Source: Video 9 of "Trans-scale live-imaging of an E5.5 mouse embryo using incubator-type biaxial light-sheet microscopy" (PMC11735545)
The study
The authors build a two-axis light-sheet microscope with an integrated incubator, look for imaging conditions that limit phototoxicity, and use it to follow individual cells in a living mouse embryo around the stage when the anteroposterior axis forms.

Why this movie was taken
It is one of three views (lateral, anterior, distal) of cell tracking in an embryo; this is the distal view. The R26-H2B-EGFP embryo, cultured in collagen gel, expresses EGFP-tagged histone H2B in all cells, marking nuclei (shown in grey). Cells were tracked manually in one hemisphere. Coloured lines are tracks, showing a 300-min subset: green, distal visceral endoderm (DVE); blue (looks cyan), visceral endoderm; yellow, epiblast. The authors assigned cells to these groups by position and movement. Single panel; 61 frames over 6 h by the printed clock, so about 6 min apart. Scale bar 50 µm.

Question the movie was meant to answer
How do individual cells of the DVE, the visceral endoderm and the epiblast move over these 6 h, and how do the movements of the three groups compare?

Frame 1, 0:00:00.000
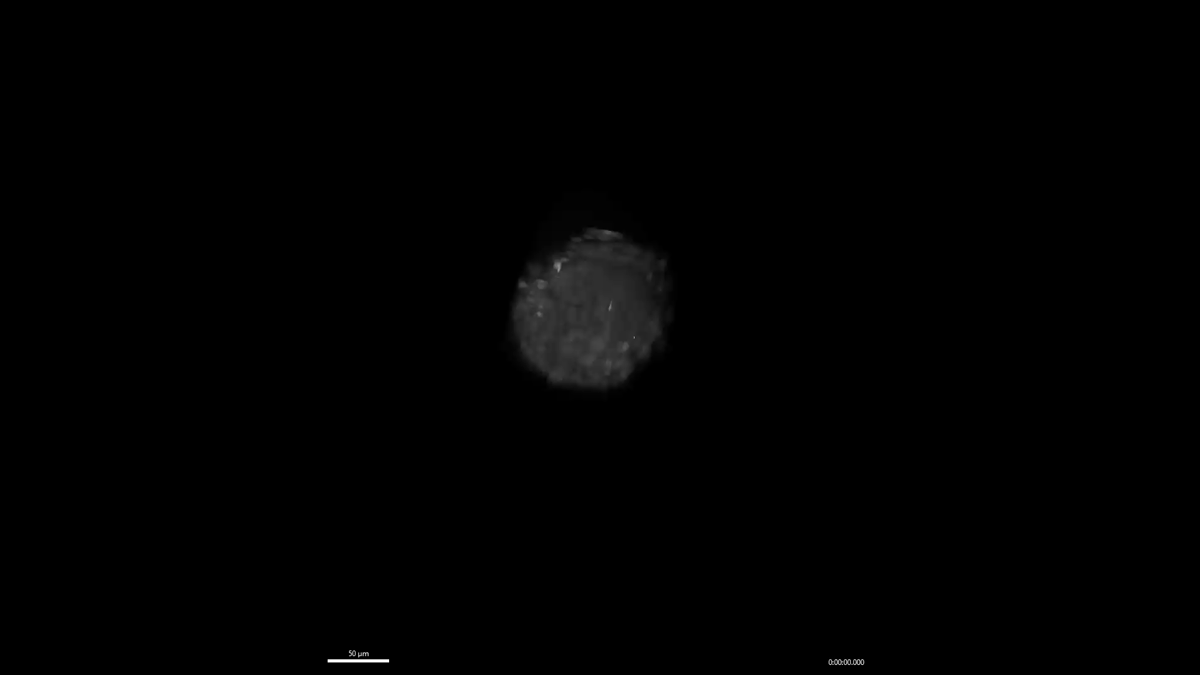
The mouse egg cylinder is about to convert its proximal-distal axis into an anteroposterior one. At E5.5 a cup of pluripotent epiblast is wrapped by a single-layered epithelium, the visceral endoderm. Other work shows that cells at its distal tip, the DVE, express Hex, Cer1 and Lefty1 [PMC4216468] and crawl to one side using Rac-dependent protrusions while staying within the epithelium [PMC2914637]. There they and related anterior visceral endoderm secrete Nodal and Wnt antagonists, protecting the adjacent epiblast from posterior signals and so helping confine the primitive streak to the opposite side.

H2B-EGFP marks chromatin in every cell, so it reports nuclear position and division but not identity; the three groups rest on the authors' assignment. The tracks will test whether DVE cells travel directionally, whether neighbouring endoderm moves with them, and whether the epiblast beneath follows or moves independently.

Seen from the distal tip, the embryo is now a compact, roughly round dome about 125-135 µm across, with nuclei crowded and blurred together because the view looks down the whole cylinder. A bright body here need not be a distal cell: the brightest one matches, in the lateral and anterior views of this embryo, a spot at the ectoplacental end, far from the DVE. No tracks are drawn yet, so migration direction is unknown. Movement toward the ectoplacental end will be foreshortened.

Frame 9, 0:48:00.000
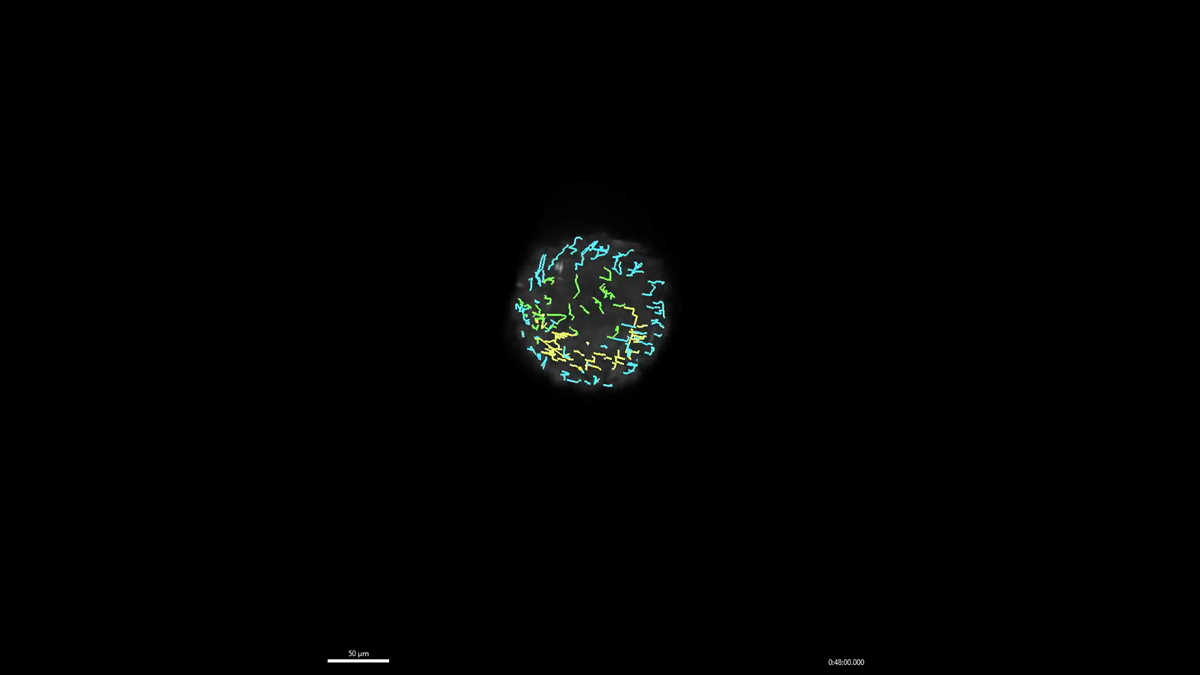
The DVE cells on one flank have begun to climb, while the epiblast mostly shuffles in place. The lateral and anterior views of this embryo identify that flank as anterior. From the distal tip its DVE cluster seems only to turn and double back, but the lateral view shows its cells rising roughly 15 µm up the anterior wall, a movement this projection hides. At least two central DVE cells extend their paths toward the side away from the tracked epiblast, where several visceral endoderm cells also advance along or toward the rim, with the longest paths roughly 20 µm. Neighbouring endoderm may therefore be rearranging with the DVE within one epithelium, rather than being pushed aside.

Epiblast nuclei zigzag within small patches, and one near the edge turns the opposite way. Nuclei shuttling along the apicobasal axis could contribute, since a similar shuttle is known in the E5.5 epiblast [PMC3704669], as could uncertain manual tracking. Many early steps in all three groups lie along a similar axis, and in the lateral view the distal tip itself moves about 9 µm distally, so embryo drift or elongation contributes. It cannot explain DVE cells climbing the other way.

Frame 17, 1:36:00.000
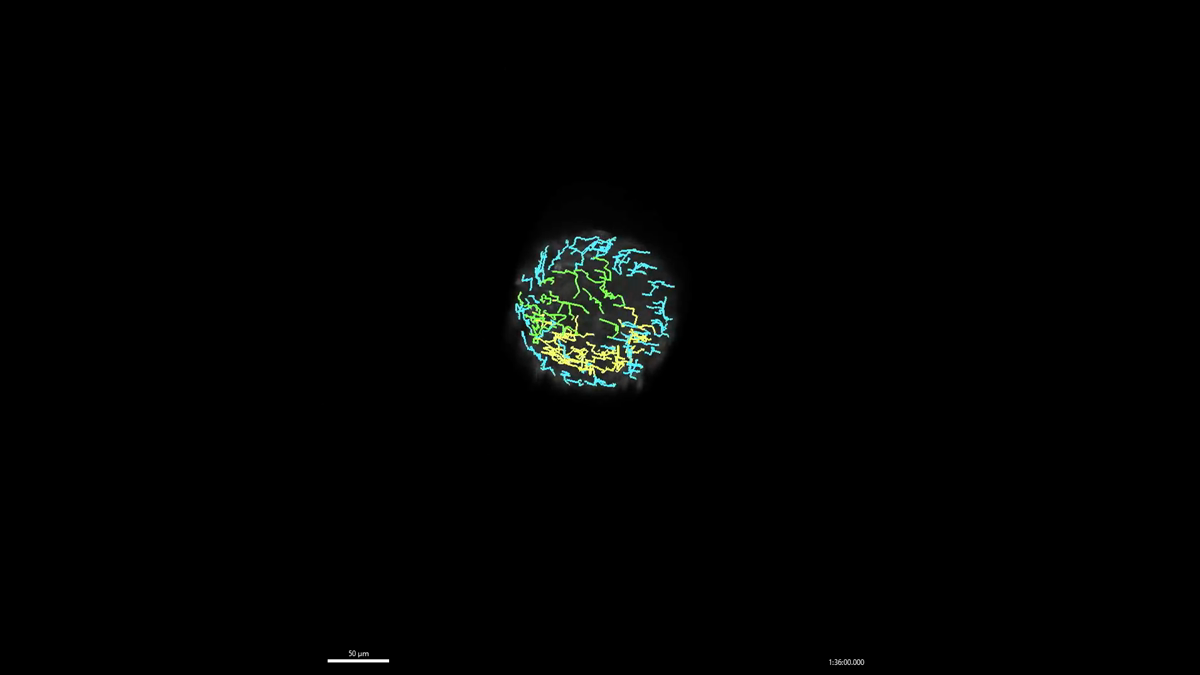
Central DVE cells are now moving together, and the DVE is streaming up the anterior wall ahead of them. Several DVE paths near the distal tip gain roughly 10-20 µm, mostly obliquely toward the side away from the tracked epiblast and toward the anterior flank. The cluster already at that flank still looks as though it turns back and forth, but the lateral view shows its leading cells rising another 15 µm or so, while cells from the tip sweep anteriorly in a line behind them. The apparent stalling is mostly foreshortening.

Beside them, on the side away from the tracked epiblast, several visceral endoderm cells veer along the rim, some toward the posterior. This weakens my suggestion of one shared flow: endoderm flanking the DVE may be spreading or slipping backward while DVE cells intercalate, though cell contacts and protrusions are not visible here.

Epiblast nuclei mostly add zigzags within the same territory, with one path extending toward the DVE, so the epiblast is not following as a sheet. These opposing endodermal directions argue against simple translation of the embryo as the sole cause, but rotation or slight swelling could still contribute.

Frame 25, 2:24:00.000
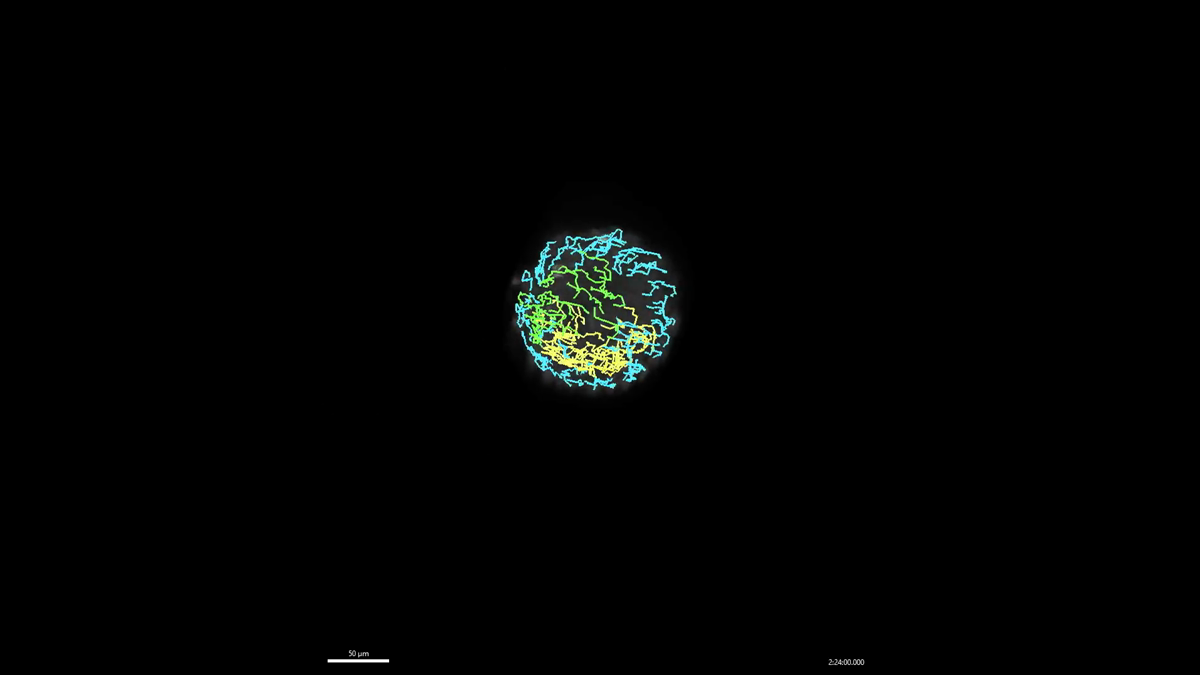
The central DVE cells keep migrating obliquely toward the anterior flank. Several paths lengthen by about 5-15 µm. DVE cells in the flank cluster seem from this side to gain little, but in the lateral view their front rises a further 5-10 µm up the anterior wall and nears the proximal limit of the tracked epiblast, while later cells fill the path behind it. They are therefore moving mainly toward the ectoplacental end, though more slowly than before.

Visceral endoderm cells on the side away from the tracked epiblast still slide along the rim toward the posterior, some by about 5-10 µm, whereas those beside the tracked epiblast mostly jitter. This supports the idea that DVE cells advance as neighbouring endoderm rearranges, though neighbour exchange cannot be seen from nuclei alone.

Most epiblast nuclei retrace their patches, but a few near the distal tip extend paths beneath the DVE, roughly in its direction. So my view of the epiblast as staying put needs qualifying: a local subset moves too. Drag through the shared basement membrane could explain this, but so could independent rearrangement or slight embryo rotation.

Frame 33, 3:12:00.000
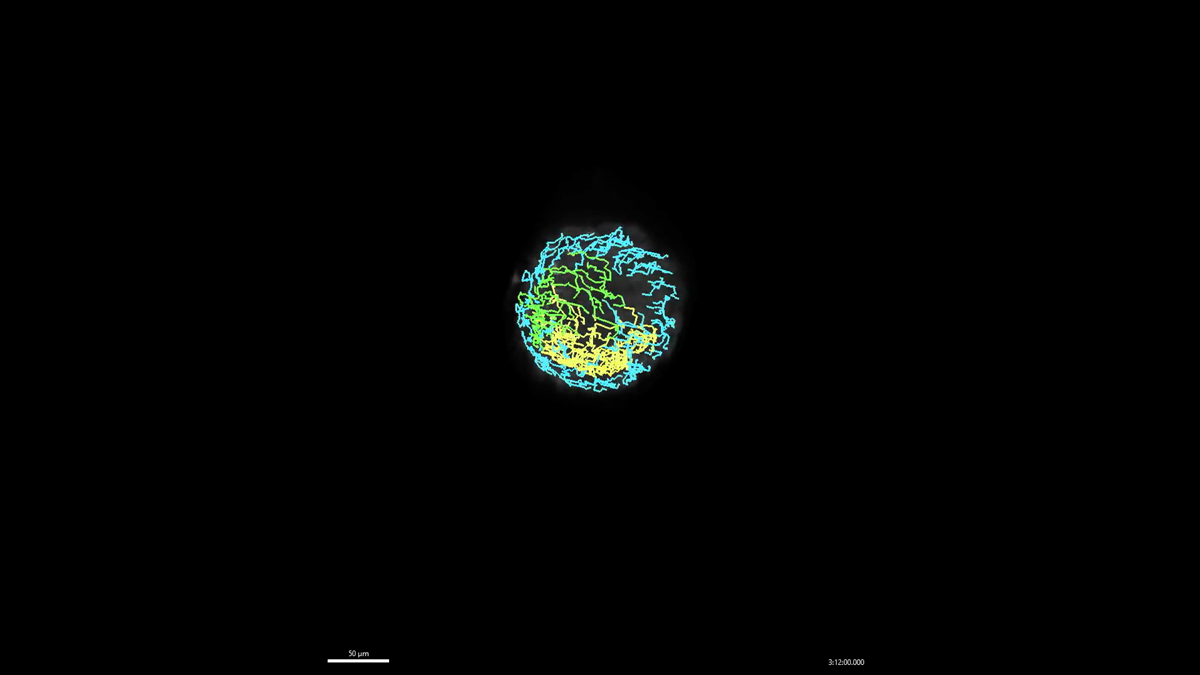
The leading DVE cells reach the end of their climb, and the endoderm behind the DVE is now moving in. In the lateral view the front, about 40 µm above where it began, meets the proximal edge of the tracked epiblast around 2:45-3:00 and begins to bend sideways. Other work finds that these cells stop at the border with the extraembryonic ectoderm and then spread laterally [PMC3042994], so that barrier is the likely cause, although nothing here marks it.

A visceral endoderm cell that started beside the tracked epiblast runs about 20 µm into the area the central DVE paths have crossed, mostly in the last 20-30 min. The lateral view shows it stepping repeatedly toward the distal tip close behind the rearmost DVE, with a few other endoderm cells shifting distally nearby. A single tracking jump is therefore unlikely, and backfilling would keep the epithelium continuous as DVE cells leave.

Central DVE paths gain modest distance. On the side away from the tracked epiblast, visceral endoderm cells add about 5 µm toward the posterior, while others lengthen their paths along the rim toward the DVE's flank, so endoderm may be passing around the DVE.

More epiblast nuclei extend toward the distal tip, and one path continues beneath the DVE, but most still zigzag locally. This strengthens the case for a moving subset without showing what drives it.

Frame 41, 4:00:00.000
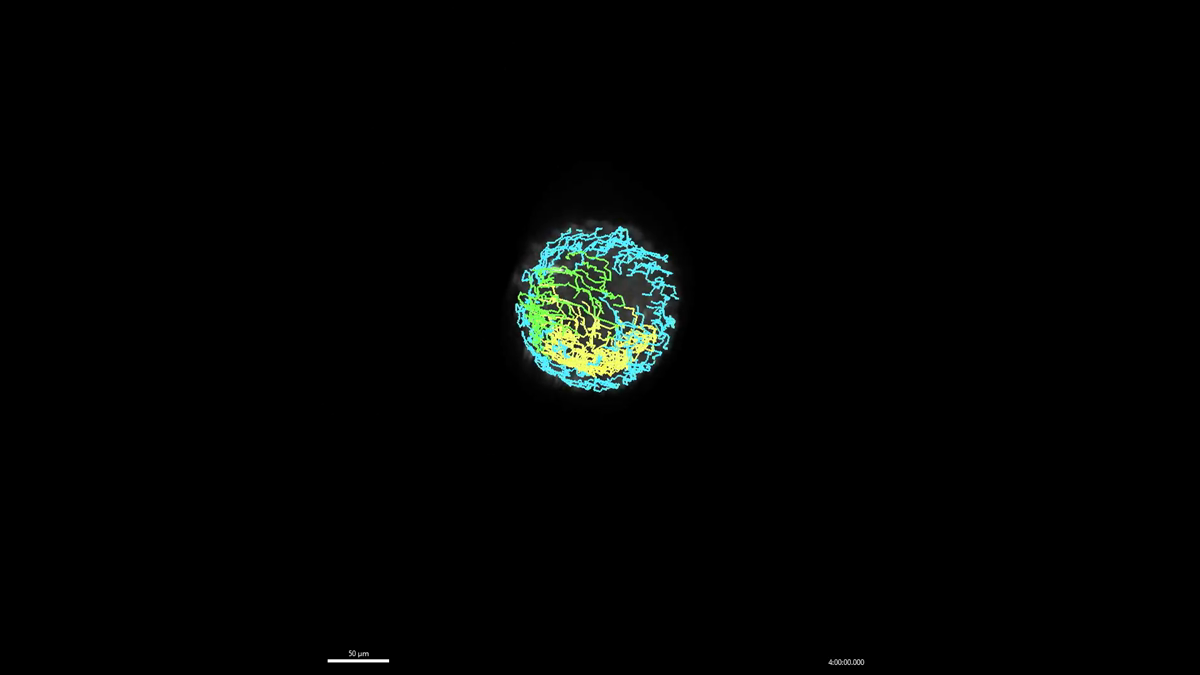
The DVE cells are slowing as a group and gathering at the anterior flank. Central DVE paths gain only about 5-10 µm, while the flank cluster thickens with short, overlapping steps. In the lateral view the leading cells climb no further; they spread sideways about 10 µm along the proximal edge of the epiblast, while the cells behind still creep anteriorly. The front being held at the extraembryonic border, with followers closing up behind it, fits this best.

The visceral endoderm cell that crossed into the area behind the DVE stays there and advances little, which fits backfilling. Endoderm on the side away from the tracked epiblast adds about 5-10 µm along the rim, while that over the tracked epiblast mostly jitters.

Epiblast nuclei again retrace their patches, with only slight extension near the tip. Untracked nuclei now show beyond the paths on the side away from the tracked epiblast, and the cylinder is slightly wider, so growth probably contributes to outward steps there.

A bright body appears at 3:54 over the leading DVE paths, but it is not among them. It switches on at the same moment in the lateral and anterior views, about 300 µm from the distal tip at the ectoplacental end, and is merely projected onto the DVE here.

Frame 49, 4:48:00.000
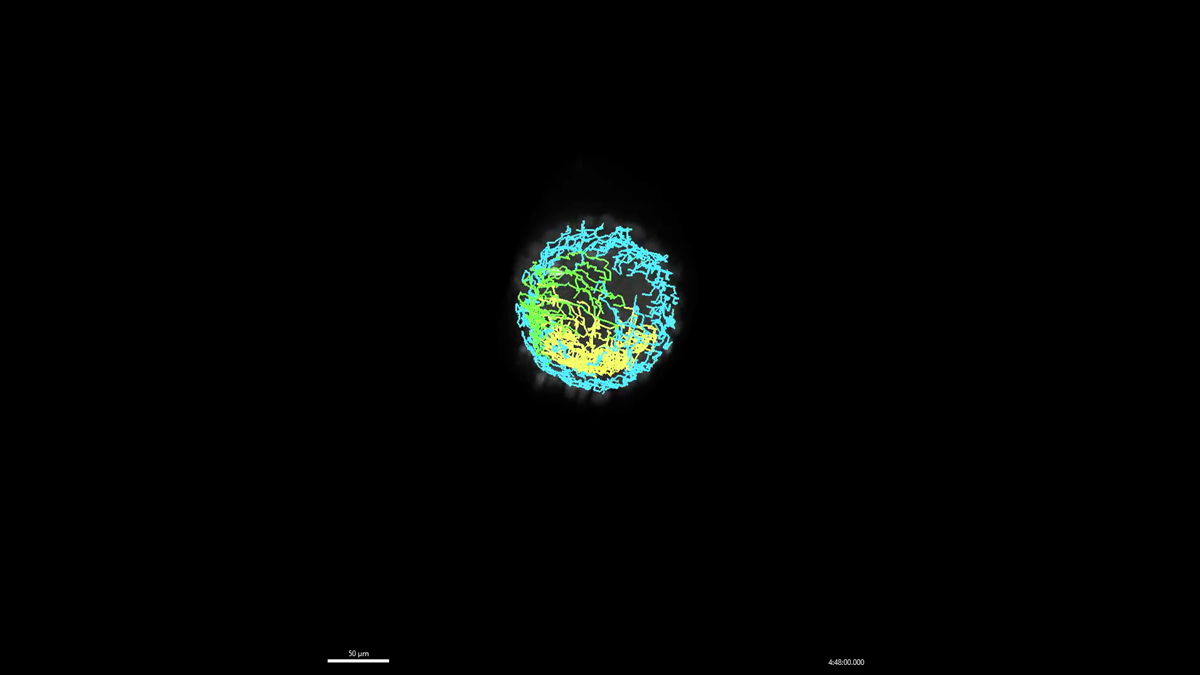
The endoderm keeps rearranging around a DVE that is closing up on its flank. Central DVE cells creep about 5 µm anteriorly, most visibly in the lateral view, and leading cells add short steps of about 5 µm into the rim, where their paths now overlap those of visceral endoderm. A second visceral endoderm cell from the tracked-epiblast side runs about 15-20 µm toward the area behind the DVE, and the first moves on by roughly 10 µm. Two cells make backfilling more plausible. The second cell's run is concentrated in about 20 min before 4:30, so a tracking error remains possible for that one.

Epiblast nuclei stay within their territories, with no clear new advance beneath the DVE.

Visceral endoderm on the side away from the tracked epiblast adds roughly 5-10 µm outward, and untracked nuclei now show beyond the paths around much of the rim, including the tracked-epiblast side. In the anterior view the embryonic part of the cylinder broadens from about 125 to 135 µm during this interval. Drift alone therefore fits poorly: the cylinder is widening, and some outward visceral endoderm steps are expansion rather than migration.

The bright body over the DVE paths stays fixed at the ectoplacental end and says nothing about DVE cells.

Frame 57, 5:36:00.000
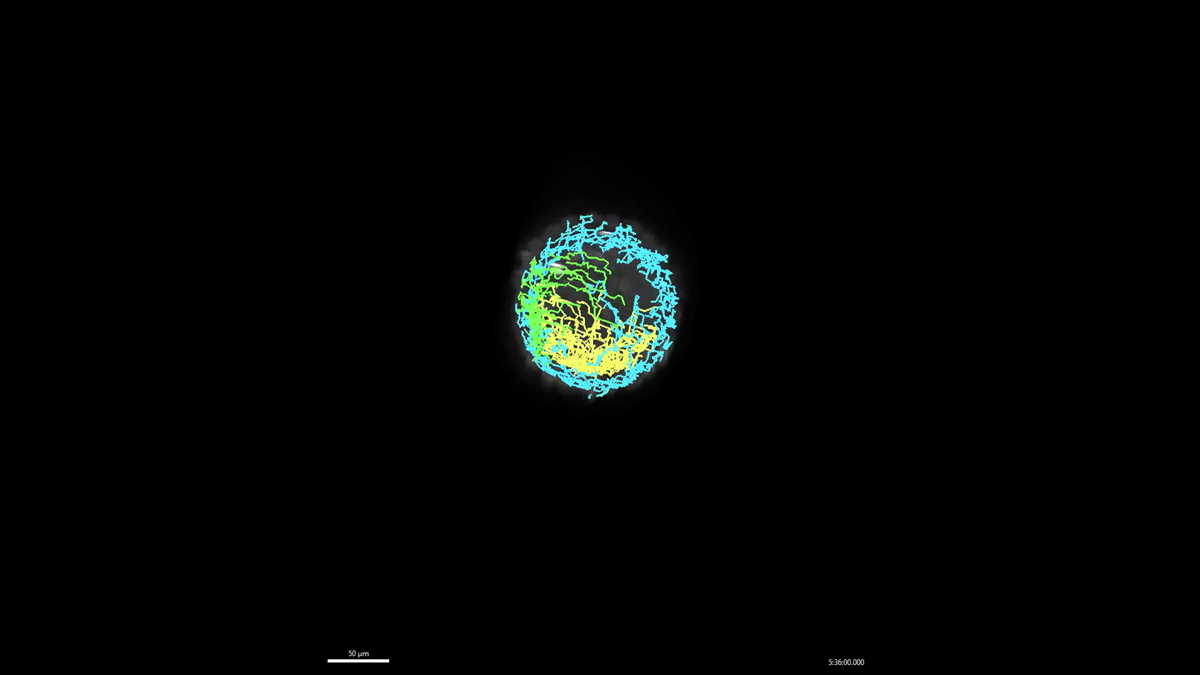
The DVE cells are now packed along the anterior flank and only creep. Their cluster thickens with short steps of about 5 µm or less, and in the lateral view even the rearmost cells near the tip still move about 5 µm anteriorly, while the front holds at the proximal edge of the epiblast. Crowding behind a stopped front fits this. Central DVE paths look shorter at their starting ends, probably because the 300-min window drops the oldest steps, not because cells retreat.

The two visceral endoderm cells behind the DVE advance little but do not return, so the backfilling reading survives. At the rim beside the tracked epiblast, a visceral endoderm path runs into a nucleus that is bright around 5:00, and a short, separate track starts roughly 10 µm away at 5:12: probably a new daughter, though a cell newly picked up is possible.

The bright body seen over the leading DVE becomes a pair of parallel bars by 5:18. The pair lies at the ectoplacental end in the other views, so it is neither a DVE division nor a DVE death.

One epiblast cell moves roughly 15 µm away from the DVE while most retrace their patches, arguing against uniform drag by the DVE.

Untracked nuclei fade beyond the tracked-epiblast rim, but the cylinder keeps its new width, so only their visibility changed.

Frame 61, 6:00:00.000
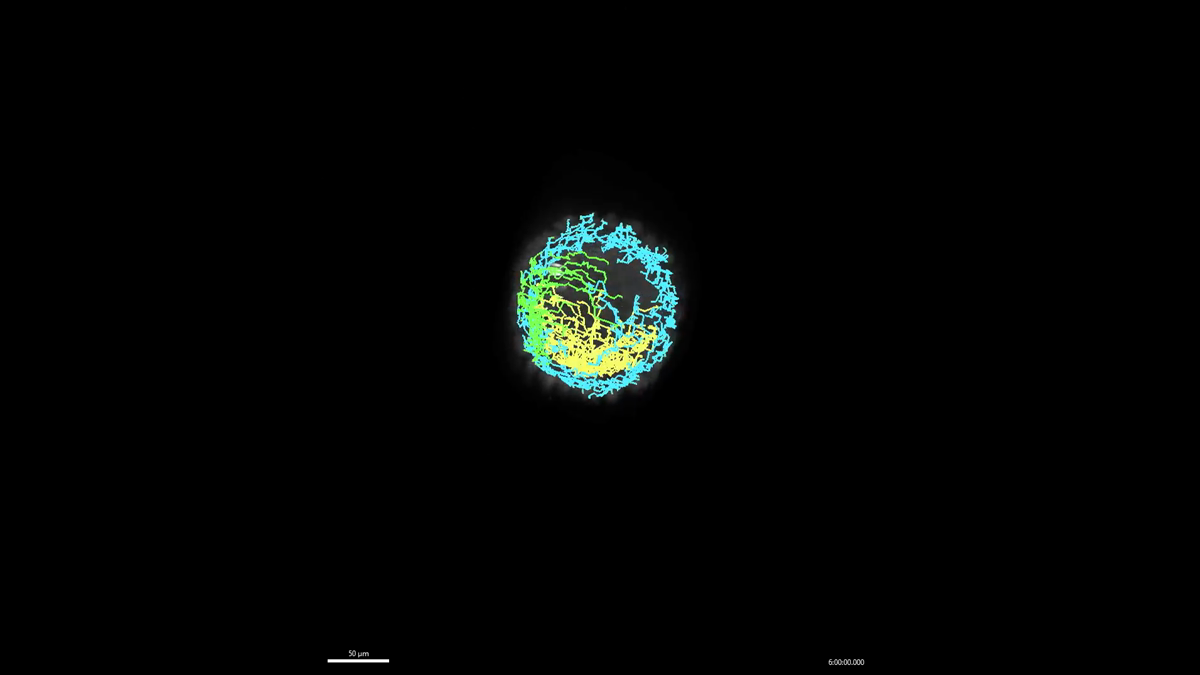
The leading DVE cells are still pressing outward at the anterior flank, stepping by about 5 µm or more, mostly after 5:42. Their paths now reach the outer edge among those of the visceral endoderm. In the lateral view the same flank moves outward without climbing further, so crowding or growth of the cylinder explains these steps better than renewed ascent. Cells nearer the tip still creep a few micrometres anteriorly.

The pair of bright bars over the DVE paths persists to 6:00 with little change in spacing. It lies at the ectoplacental end, about 300 µm from the distal tip. Two hours of brightness and over 40 min as a fixed pair do not look like a normal anaphase; dying cells or debris are likelier, but the movie does not settle which.

The two visceral endoderm cells behind the DVE hold position. Most epiblast nuclei retrace their patches, though one path extends near the distal tip into the area behind the DVE.

Over six hours, then, DVE cells made the most coherent directional migration, the endoderm rearranged unevenly around them, and most of the epiblast did not follow. The forces responsible cannot be read from nuclei alone.

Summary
In the E5.5 egg cylinder, migrating DVE cells turn a proximal-distal pattern into an anteroposterior one. Other work shows that they crawl within the visceral endoderm, then signal to the epiblast beneath. Here, DVE cells on one flank, anterior in the companion views, were already climbing by 0:48. By 1:36 central DVE cells were moving obliquely toward that flank, while endoderm on the side away from the tracked epiblast slid along the rim. The lateral view of the same embryo shows the front rising about 40 µm, meeting the proximal edge of the epiblast near 3:00, then spreading sideways. The rest slowed around 4:00 and crept to the end, packing along the flank. The longest DVE paths probably span 30-50 µm in this projection, though overlap makes individual lengths uncertain. Two visceral endoderm cells entered the area behind them, around 3:00 and 4:30, and stayed. Most epiblast nuclei zigzagged within local territories. A few extended beneath the DVE, and one moved the opposite way. The cylinder also lengthened and widened, by roughly 10-20% in width. H2B-EGFP shows only nuclei, so protrusions, neighbour exchange and forces remain unseen.

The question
The movie answers this partly. DVE cells move most coherently, from the distal region to the anterior flank (1:36, 3:12 and 6:00). Visceral endoderm moves unevenly: sliding or stepping outward on the side away from the tracked epiblast, jittering over the tracked epiblast, and sometimes entering behind the DVE (3:12, 4:48). Most of the epiblast stays local and does not follow as a sheet (3:12, 6:00). Three limits remain. Groups were assigned partly by movement, so the contrast is not fully independent. Distal projection hides movement up the cylinder, which made climbing DVE cells look stalled. Embryo drift and growth were not removed, and part of the area behind the DVE carries no tracks. Speeds and directional persistence need the three-dimensional coordinates.

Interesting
1. Two visceral endoderm cells enter behind the DVE. They could be backfilling to keep the epithelium continuous. Confidence is moderate: the lateral view shows the first stepping close behind the rearmost DVE, with others shifting distally, but the second run was brief. Retracking in three dimensions with a membrane marker, then blocking DVE migration, would test whether entry depends on it.

2. Epiblast nuclei near the tip take longer paths than the rest, some beneath the DVE. Local coupling through the basement membrane is possible, but one cell moved oppositely, so confidence is low. Correlating overlying and underlying velocities after drift correction, with labelled basement membrane, would test it.

3. The DVE front stops at the proximal edge of the epiblast and turns sideways. Other work attributes this stop to static endoderm over the extraembryonic ectoderm that does not exchange neighbours [PMC3042994]. Confidence is moderate, because no border is marked here. A border marker and a Lefty1 mutant, in which these cells are known to overrun the border [PMC3042994], would test it. The bright bars over the DVE at 5:18-6:00 are not part of this story: they lie at the ectoplacental end.

